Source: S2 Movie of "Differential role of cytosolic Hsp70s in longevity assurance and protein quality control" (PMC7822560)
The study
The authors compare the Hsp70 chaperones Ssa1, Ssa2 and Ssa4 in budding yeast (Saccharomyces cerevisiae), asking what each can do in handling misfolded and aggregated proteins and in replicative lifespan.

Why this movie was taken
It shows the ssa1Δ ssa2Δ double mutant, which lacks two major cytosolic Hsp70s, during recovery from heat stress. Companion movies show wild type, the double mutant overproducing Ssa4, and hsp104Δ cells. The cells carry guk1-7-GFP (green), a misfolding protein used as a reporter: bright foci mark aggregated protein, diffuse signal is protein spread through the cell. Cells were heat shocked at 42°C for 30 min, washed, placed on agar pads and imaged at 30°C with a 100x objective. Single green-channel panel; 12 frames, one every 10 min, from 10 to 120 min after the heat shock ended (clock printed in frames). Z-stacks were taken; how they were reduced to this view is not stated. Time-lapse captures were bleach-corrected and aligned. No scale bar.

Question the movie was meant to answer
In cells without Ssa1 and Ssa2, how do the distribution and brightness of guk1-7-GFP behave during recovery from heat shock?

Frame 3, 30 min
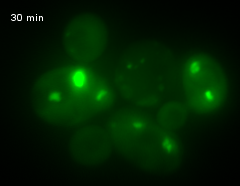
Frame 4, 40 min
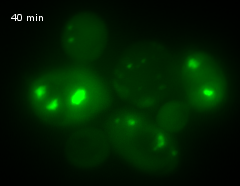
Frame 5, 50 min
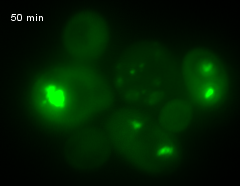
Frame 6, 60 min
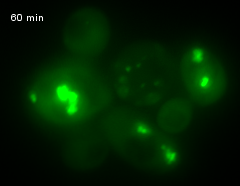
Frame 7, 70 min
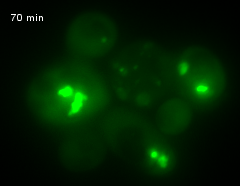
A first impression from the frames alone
Small cells that begin free of foci each acquire one during the 30°C recovery. Frames: at 10-20 min all three cells show only diffuse guk1-7-GFP. The upper cell has foci intermittently from 30 min and in every frame from 70 min. The lower cell shows them from 90 min and the smallest from 100 min, and all three hold one at 120 min. The 42°C stress was over by then, so these foci were not simply left behind by the heat. Inference: without Ssa1 and Ssa2, newly made or still-misfolded reporter may keep aggregating at 30°C, or aggregate may enter from an attached mother. The field-wide rise in foci would then partly be new deposition rather than failed clearance alone. Out-of-focus foci and unknown parentage are the main caveats.

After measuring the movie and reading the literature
Small yeast cells gain protein clumps after heat
In one movie of yeast lacking two Hsp70 chaperones, all three small cells with no visible protein clump just after heat shock gained a brightening one within two hours, which fits the authors' report that such cells form clumps even without heat.

The tests that would settle cause are missing: no unheated time-lapse, translation block, old/new protein label, bud-neck view or z-stack. What follows is about three cells in one field.

Cells lacking Ssa1 and Ssa2 are expected to keep what heat left behind. Yet 3 of 3 cells that look empty at 10-20 min, of 7 in the field, hold a focus at 120 min. The upper cell has foci at 30-40 min, none at 50, a faint one at 60 and one in every frame from 70. The lower cell has them from 90; the smallest marginally at 100, clearly at 110-120. They brighten: upper 1030 to 3274, lower 410 to 1977, smallest 422 to 1267, while each cell's diffuse signal is nearly flat. A reference focus in the middle cell holds steady to 110 min, so gain is not the cause; that cell's summed focus contrast does rise, so growth of foci is not special to the three.

Depth is the main weakness. A weak in-focus implant is detected but a blurred one is missed, and the upper cell's foci vanish at 50 min. Foci out of plane at the start cannot be excluded.

The other movies narrow the claim. In the Ssa4 overproducer 0 of 2 initially empty cells gain a focus, but two cells lose one and regrow one. In wild type no cell starts empty; one clears fully and has two foci again from 100 min, and another that never fully cleared regrows. Late aggregation is thus not confined to the double mutant, and illumination or the pad may contribute. The hsp104Δ movie is static.

Entry from a mother is less likely, by inference: foci begin faint and grow, the lower cell's first foci do not lie towards its neighbour, and the upper cell is dimmer than the bright one it touches. Parentage is unknown.

The paper supplies the ordinary account: about 70-76% of unheated double-mutant cells have guk1-7-GFP foci at 30 °C, and a later paper agrees. Cells starting empty should acquire foci anyway. New synthesis is untested; guk1-7 aggregates under heat with translation blocked. Deposits appearing in empty cells, restrained by Hsp70, are described in ageing yeast.

Left as new is the per-cell onset during recovery. Fig 3D counts positive cells and Fig 3E follows tracked foci, so neither shows it. But Fig 3D stops at 60 min, when only one of these three cells had shown foci, so the challenge to it is weak.

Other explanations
1) Existing foci moving into the imaged plane (about 0.2 as main cause). For: U has two foci at 40 min and none at 50; blurred implants are missed; dark nuclei or vacuoles suggest a section (inference). Against: rise in order in all three cells; reference focus in another cell steady to 110 min.
2) Entry from an attached mother (about 0.1). For: L and S touch the elongated cell, and L's focus at 100 min is on the side facing it. Against: L has two faint foci at 90 min, not on that side; foci start faint and grow; U (medians 39-51) is dimmer than its bright neighbour (medians 71-96 in a box including foci, 25th percentile 51-68). Parentage unknown.
3) Illumination or pad stress prompting aggregation (about 0.3 as a contributor; overlaps with the best explanation). For: WT right cell 0.11 at 100 -> 0.62 at 120 min; S3 TL 0.08 at 50 -> 0.75 at 120 and TR 0.05 at 30 -> 0.82 at 120. Against: two WT cells stay clear after heat foci disperse and two S3 cells stay clear throughout (one weak WT edge detection at 110-120). No unilluminated control exists.
4) Bleach-correction gain (<0.05): ratio to the cell's own diffuse signal rises.

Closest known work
Nearest: PMC7822560 (source, opened). Same strain and reporter; foci in most unheated cells at 30 °C. What is left: per-cell onset and growth in initially empty cells during recovery, in 3 cells.
PMC9636550 (passages): same reporter; more guk1-7-GFP aggregates in ssa1Δ ssa2Δ at 30 °C and reduced clearance during continuous 38 °C. guk1-7 aggregates at 38 and 42 °C even with translation blocked, so new synthesis is not required under heat. Differs: no recovery onset in small cells in the passages read.
PMC4635334 (passages): a deposit appears in previously deposit-free cells, marked first by Hsp42; loss of SSA1/SSA2 is reported to speed it; under 4% of WT and single-mutant buds carry one. Differs: ageing, Hsp104/Ssa1 markers.
PMC11785122 (passages): Pab1 inclusions in about half of unstressed ssa1Δssa2Δ cells. Differs: other protein.
PMC4957761: search listing only, not opened.

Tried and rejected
Rejected: repeated frames (consecutive correlation 0.63-0.87), bleach-correction gain, saturation of the small foci.
Not used: automatic diameters (U 39 to about 50 px, L 37 to about 46, noisy); S3 whole-field counts (clock text detected; TL lies under the clock, so TR is the cleaner case); S4 (first-to-last correlation 0.94, foci 108 to 98), whose cells hardly move.
Corrected after the last check: the WT right cell never fully cleared (1-2 foci at 50-90 min), so only one WT cell truly clears and regains foci.
Searches for light-induced foci and for reappearance in recovery gave no direct match in titles and abstracts.

